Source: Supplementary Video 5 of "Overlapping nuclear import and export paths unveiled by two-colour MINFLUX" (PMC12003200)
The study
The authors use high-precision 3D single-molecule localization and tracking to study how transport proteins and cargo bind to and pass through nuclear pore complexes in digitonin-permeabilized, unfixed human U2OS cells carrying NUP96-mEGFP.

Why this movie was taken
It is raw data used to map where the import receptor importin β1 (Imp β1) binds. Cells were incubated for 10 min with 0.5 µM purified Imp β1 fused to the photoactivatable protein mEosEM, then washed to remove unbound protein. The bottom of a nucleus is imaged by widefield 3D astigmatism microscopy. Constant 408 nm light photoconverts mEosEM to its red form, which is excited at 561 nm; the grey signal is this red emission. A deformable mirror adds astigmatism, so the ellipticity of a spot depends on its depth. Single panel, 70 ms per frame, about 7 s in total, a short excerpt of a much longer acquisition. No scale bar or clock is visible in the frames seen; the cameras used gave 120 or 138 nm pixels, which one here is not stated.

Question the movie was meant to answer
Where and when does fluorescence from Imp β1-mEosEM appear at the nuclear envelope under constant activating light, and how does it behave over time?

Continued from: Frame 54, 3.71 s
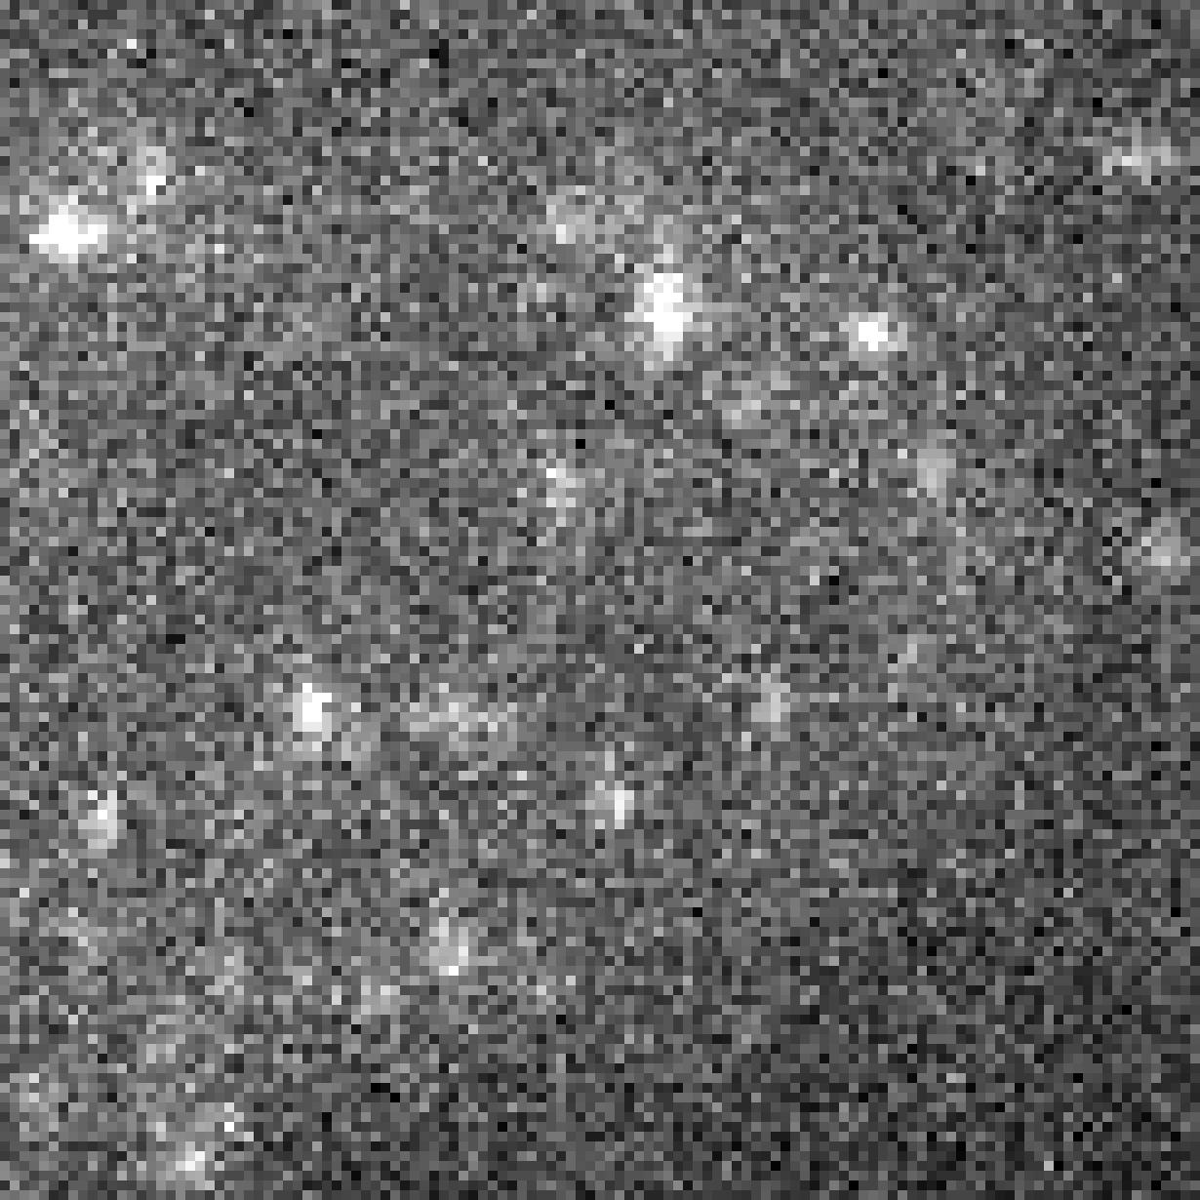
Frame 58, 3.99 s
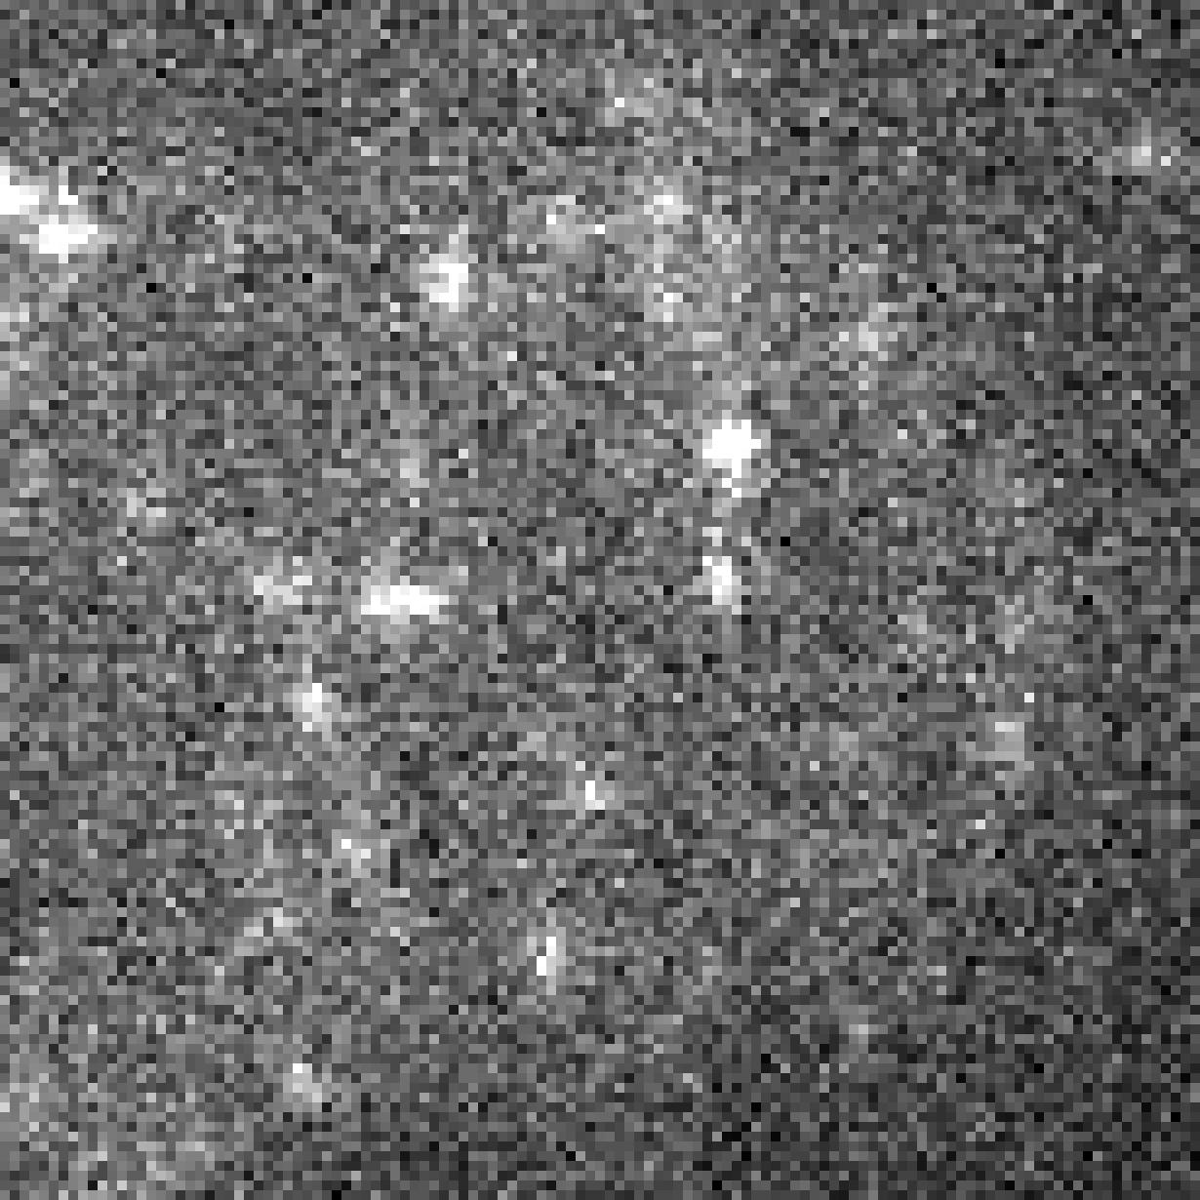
Importin β1 stays confined at several separate sites while its neighbours flicker. The bright emitter toward the upper left and the upright one left of centre hold position and shape through all five frames, at least 280 ms, and another toward the upper right does so while fading. The weak emitter near the upper right corner is also unchanged, but it lies outside the apparent nucleus and is not good evidence for pore binding.

High and left of centre, signal seems to travel roughly 0.7 µm. At 3.85 s, however, both sites shine together before the first goes dark, so two importins, probably at neighbouring pores, explain it better than one moving.

A sideways-stretched emitter, at most faint at 3.92 s, brightens sharply by 3.99 s, about 2 µm from the upright one. This again suggests local differences in depth. Right of centre, one site lit at 3.85 s persists while another brightens above it, so fading elsewhere is not net release.

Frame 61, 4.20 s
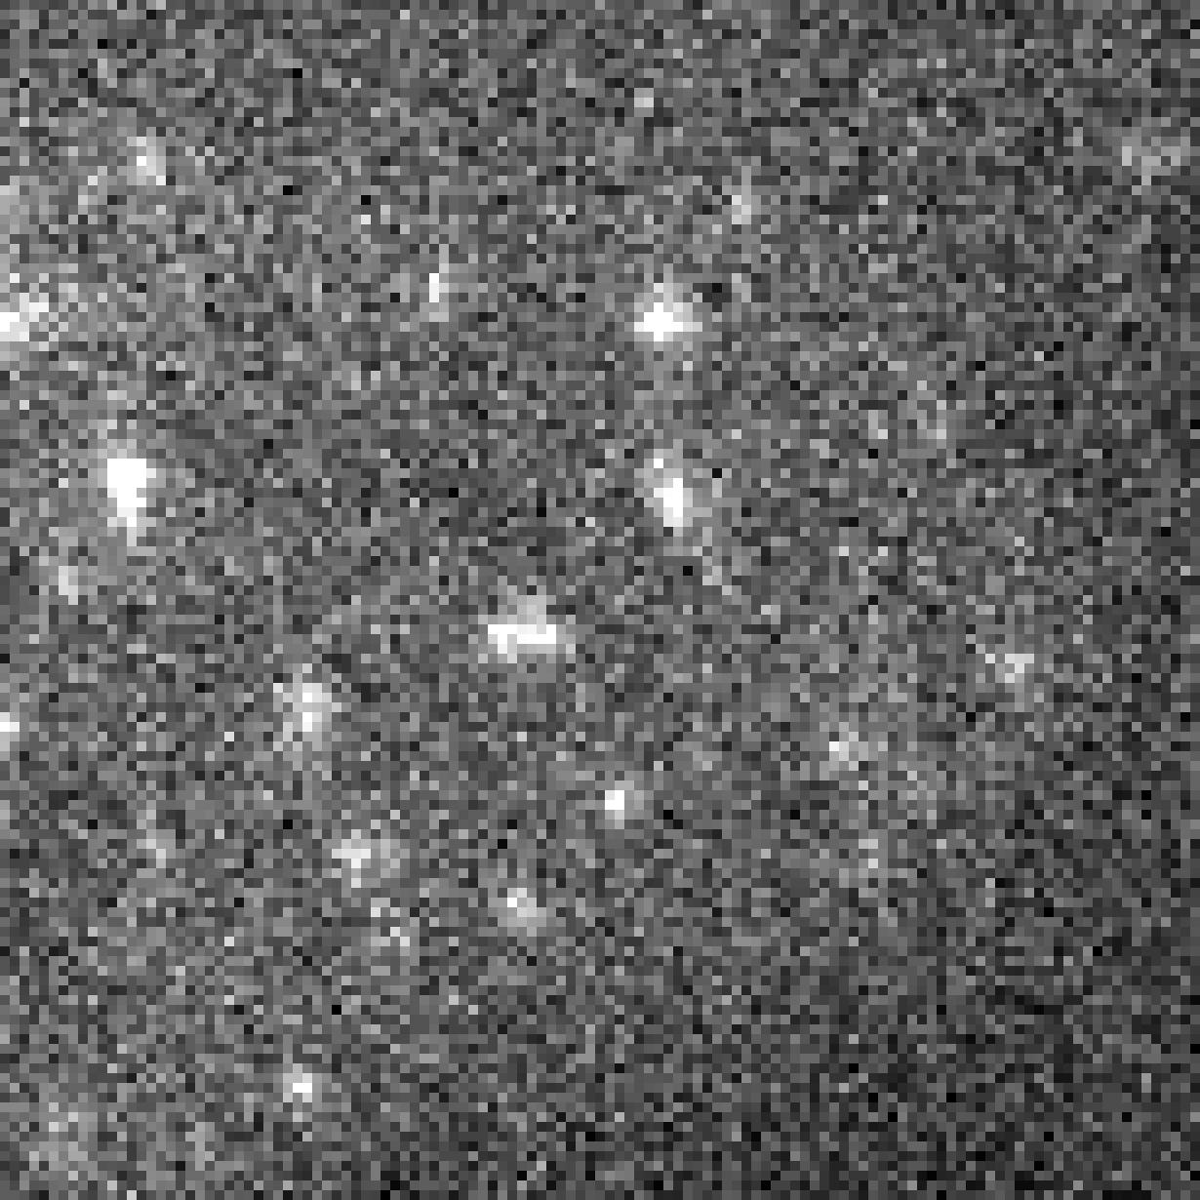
Importin β1 stays held at a few sites, while other emissions end or begin within one 70 ms exposure. The upright emitter left of centre keeps its site, extending its apparent occupancy from 3.57 s to about 0.6 s despite a broader shape at 4.06 s, when a neighbour probably overlaps it. The upper-left emitter also holds for about 0.5 s but dims over several frames. One mEosEM bleaching usually ends in a single step, so this may reflect brief blinking, a depth change or several tags.

The bright sideways-stretched emitter vanishes by 4.06 s. After a dark frame, a similar one appears roughly 1.5 µm away and brightens by 4.20 s, probably another importin. At the left, a molecule lit at 4.13 s remains faintly visible when a brighter one appears over a micrometre away, which also favours two molecules over travel.

The weak emitter near the upper right corner persists outside the apparent nucleus and shows no such switching.

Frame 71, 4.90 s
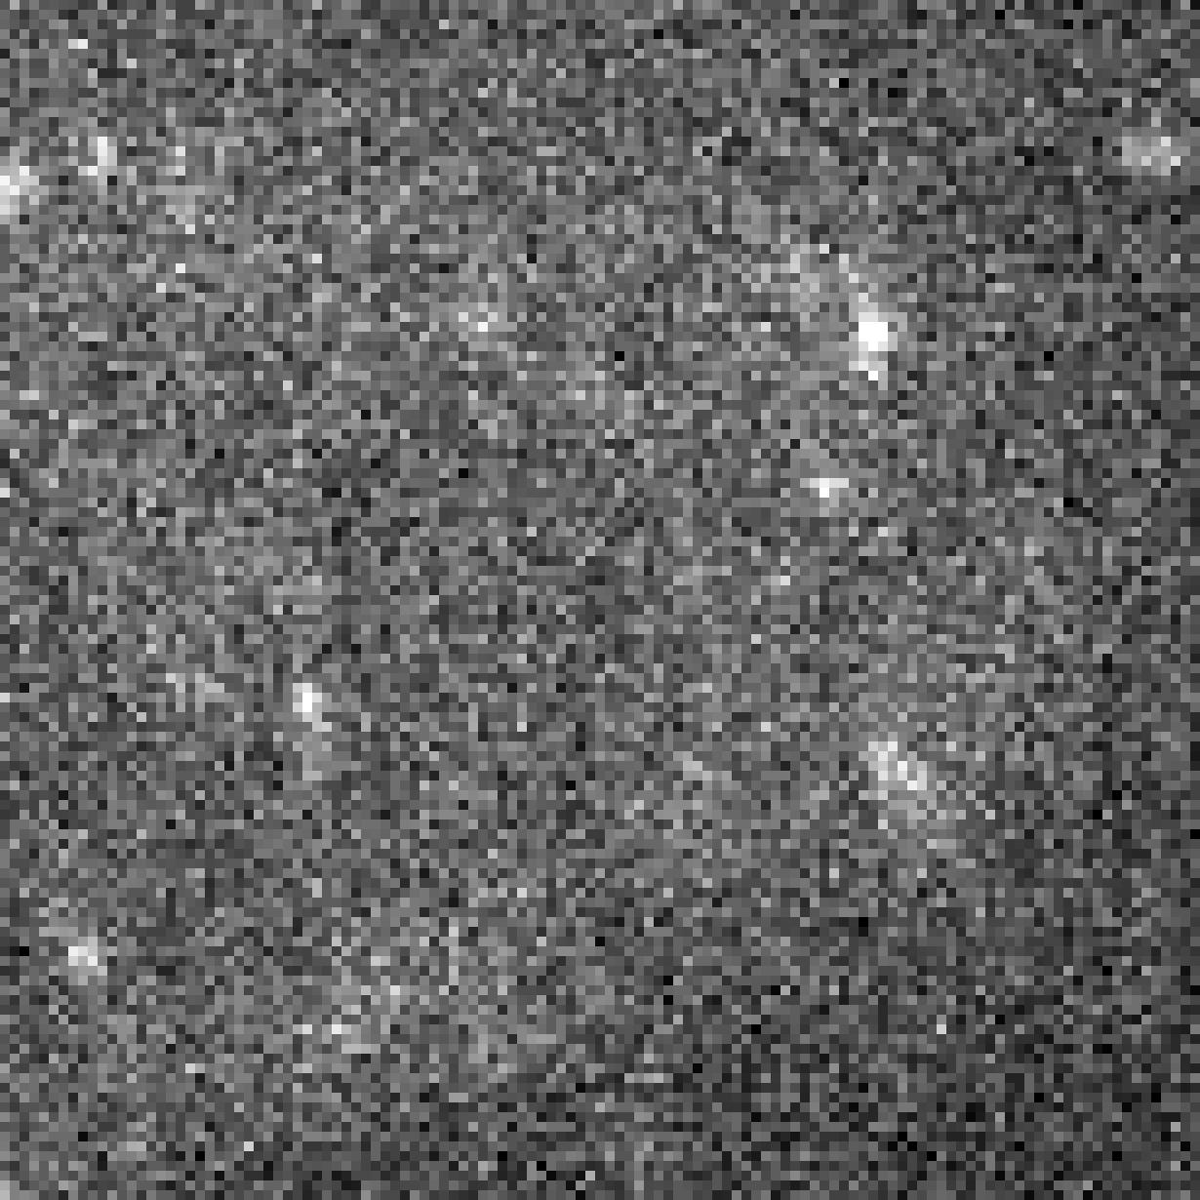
Some importin β1 sites remain occupied as most of the emitters bright at 4.20 s go dark, including the central sideways-stretched one by 4.34 s. The upright emitter left of centre is seen in every frame, extending its apparent occupancy from 3.57 s to about 1.3 s.

Right of centre, a diffuse signal at 4.41 s sharpens by 4.55 s, stays in place and dims by 4.90 s. It therefore marks confinement for about 0.5 s, probably on FG repeats in one pore. A bright upright emitter appears roughly 2 µm away while it is still visible, so this is another molecule, not travel.

The emitter near the upper right corner weakens at 4.55 s and recovers, but otherwise glows at a nearly constant low level. That steadiness, outside the apparent nucleus, fits one long-lived source better than a series of importins converting in turn.

Other importins hold for two or three sampled frames before vanishing. Fewer shine now, but this is within the flicker seen earlier and does not show net release.

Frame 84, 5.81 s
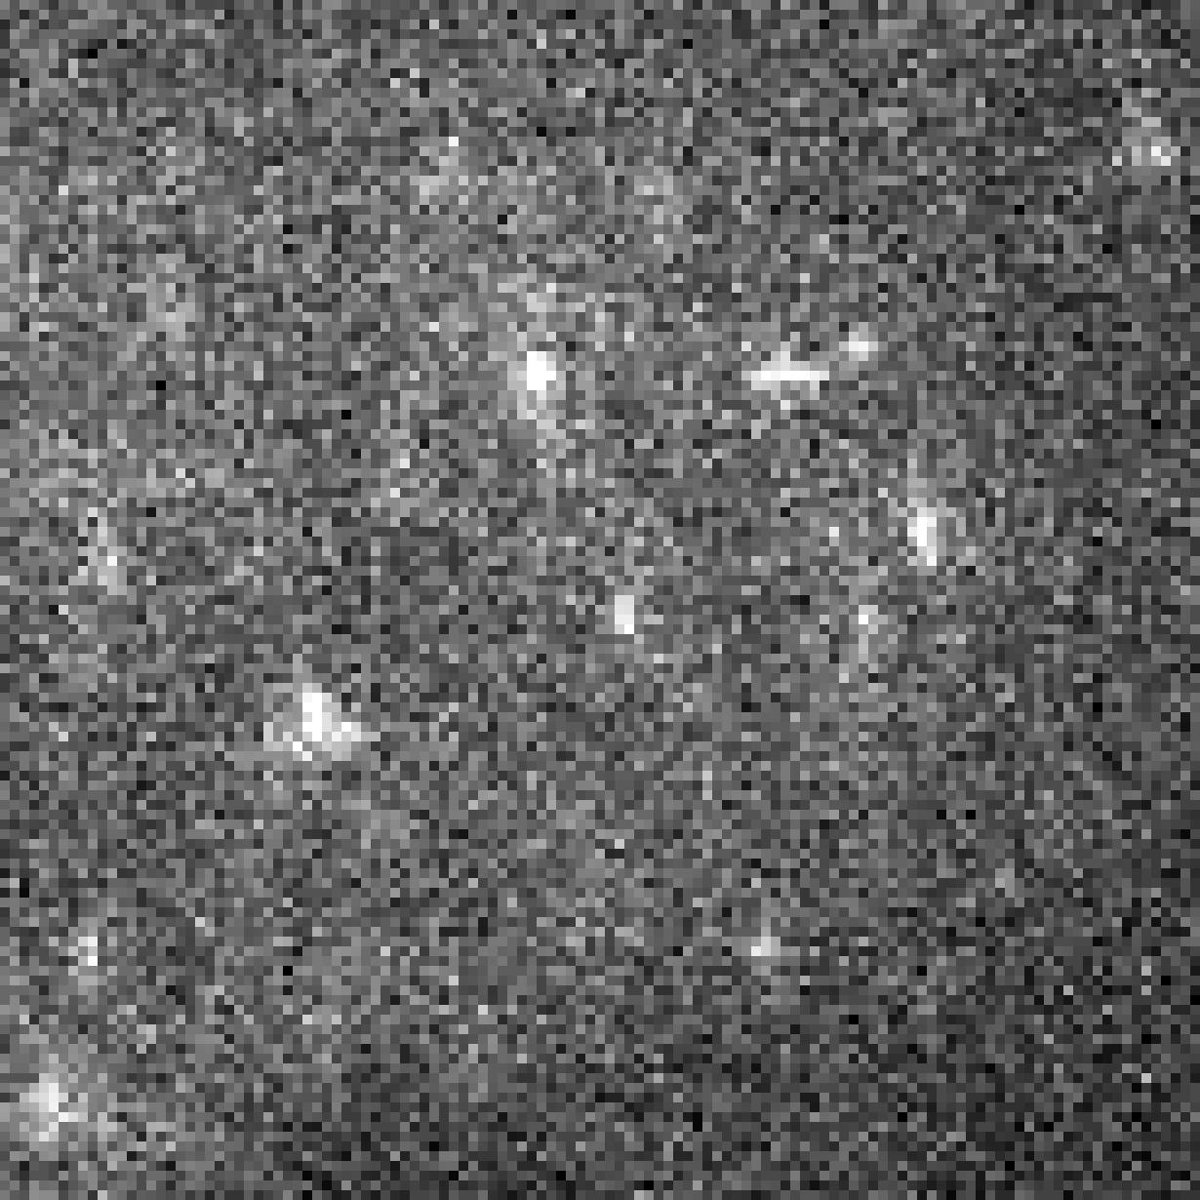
Importin β1 continues to occupy one site left of centre, where signal is found whenever sampled from 3.57 to 5.81 s, about 2.2 s. By 5.32 s the upright emitter has a wide, sideways base. At 5.53 s stretched light lies nearer the left instead, and the broad-based shape is back at 5.67 and 5.81 s. Overlapping importins at different depths, perhaps in neighbouring pores, explain this better than one molecule. The site therefore probably reports several importins in turn rather than one long binding event.

High in the field, two sites about a micrometre apart light alternately: one at 5.18 s, the other at 5.32 s, both at 5.67 s and only the second at 5.81 s. Their coexistence argues against a single importin moving between them.

Right of centre, another site dims at 5.18 s and rebrightens in place by 5.32 s. The steady faint emitter near the upper right corner is still present outside the apparent nucleus. New emitters inside it keep replacing lost ones, so many importins remain bound.

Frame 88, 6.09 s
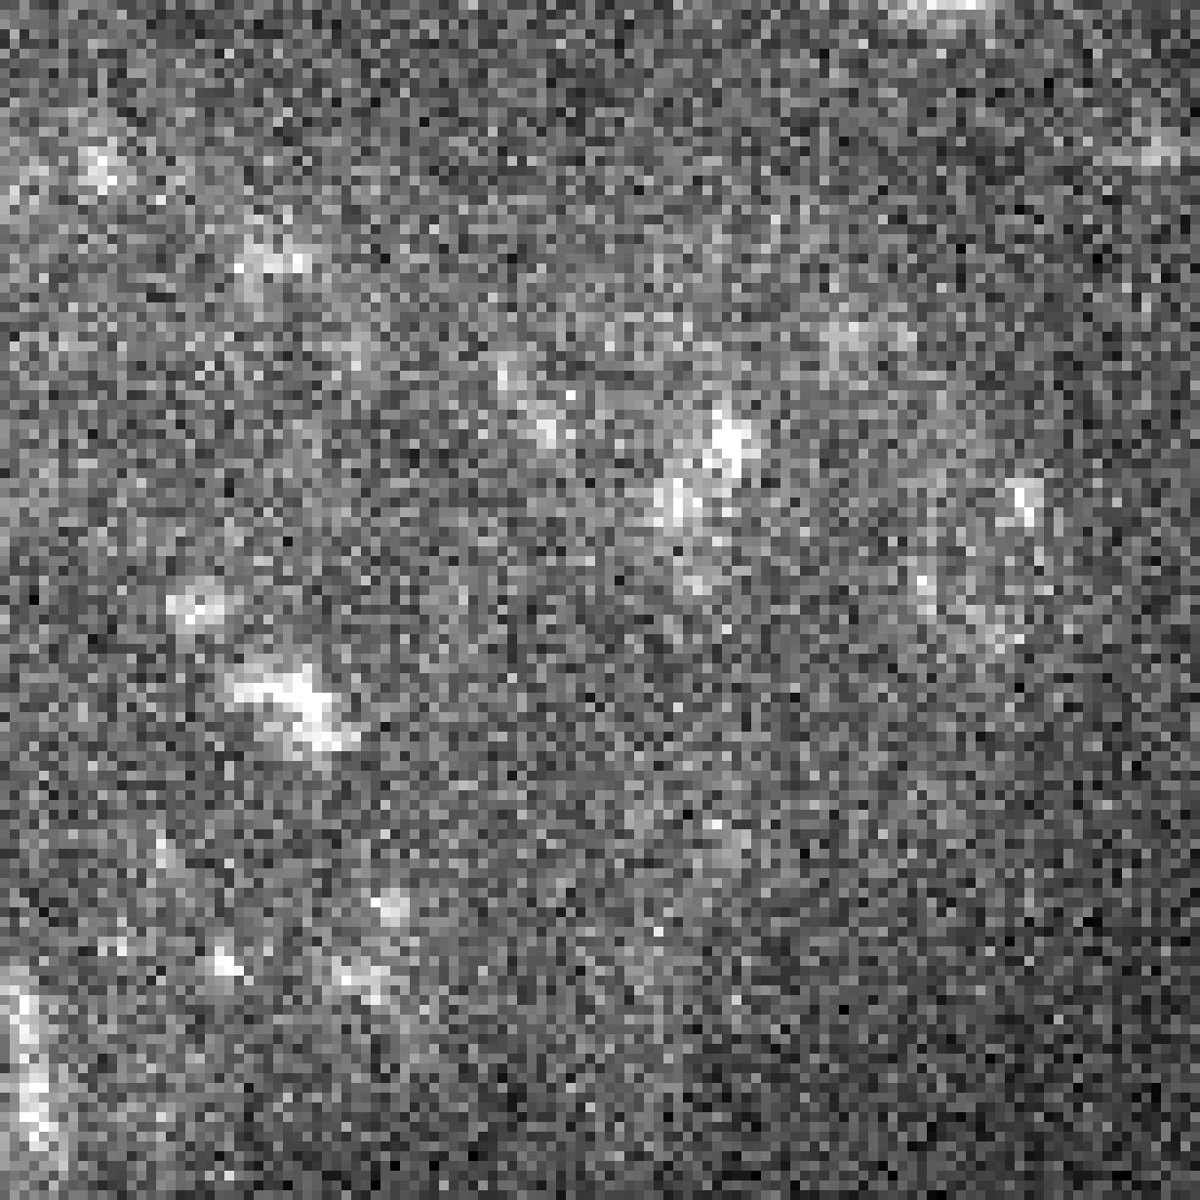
Importin β1 remains bound across the envelope as individual tags switch at their usual rate. By 5.88 s three bright emitters high in the field and at the right have gone dark, but about half of the clearest ones, including the brightest left of centre, keep emitting. Other sites have lit up by 5.95–6.02 s. This ordinary turnover, in washed cells, fits chance switching of mEosEM on a retained population better than release and rebinding.

The site left of centre emits in all five frames, extending its apparent occupancy from 3.57 s to about 2.5 s. At 6.09 s the signal lengthens toward its upper left while the original position stays lit, supporting the view that several importins, probably in neighbouring pores, contribute there.

Right of centre, a bright molecule at 6.02 s keeps its place at 6.09 s while another lights nearly 1 µm away, so neither has travelled. Along the lower left edge, one patch becomes an elongated line by 6.02 s, probably from overlapping neighbours. High in the field, the bright upright emitter is lost at 5.88 s, and the weaker signal just below it, which then holds its place, is probably a separate importin.

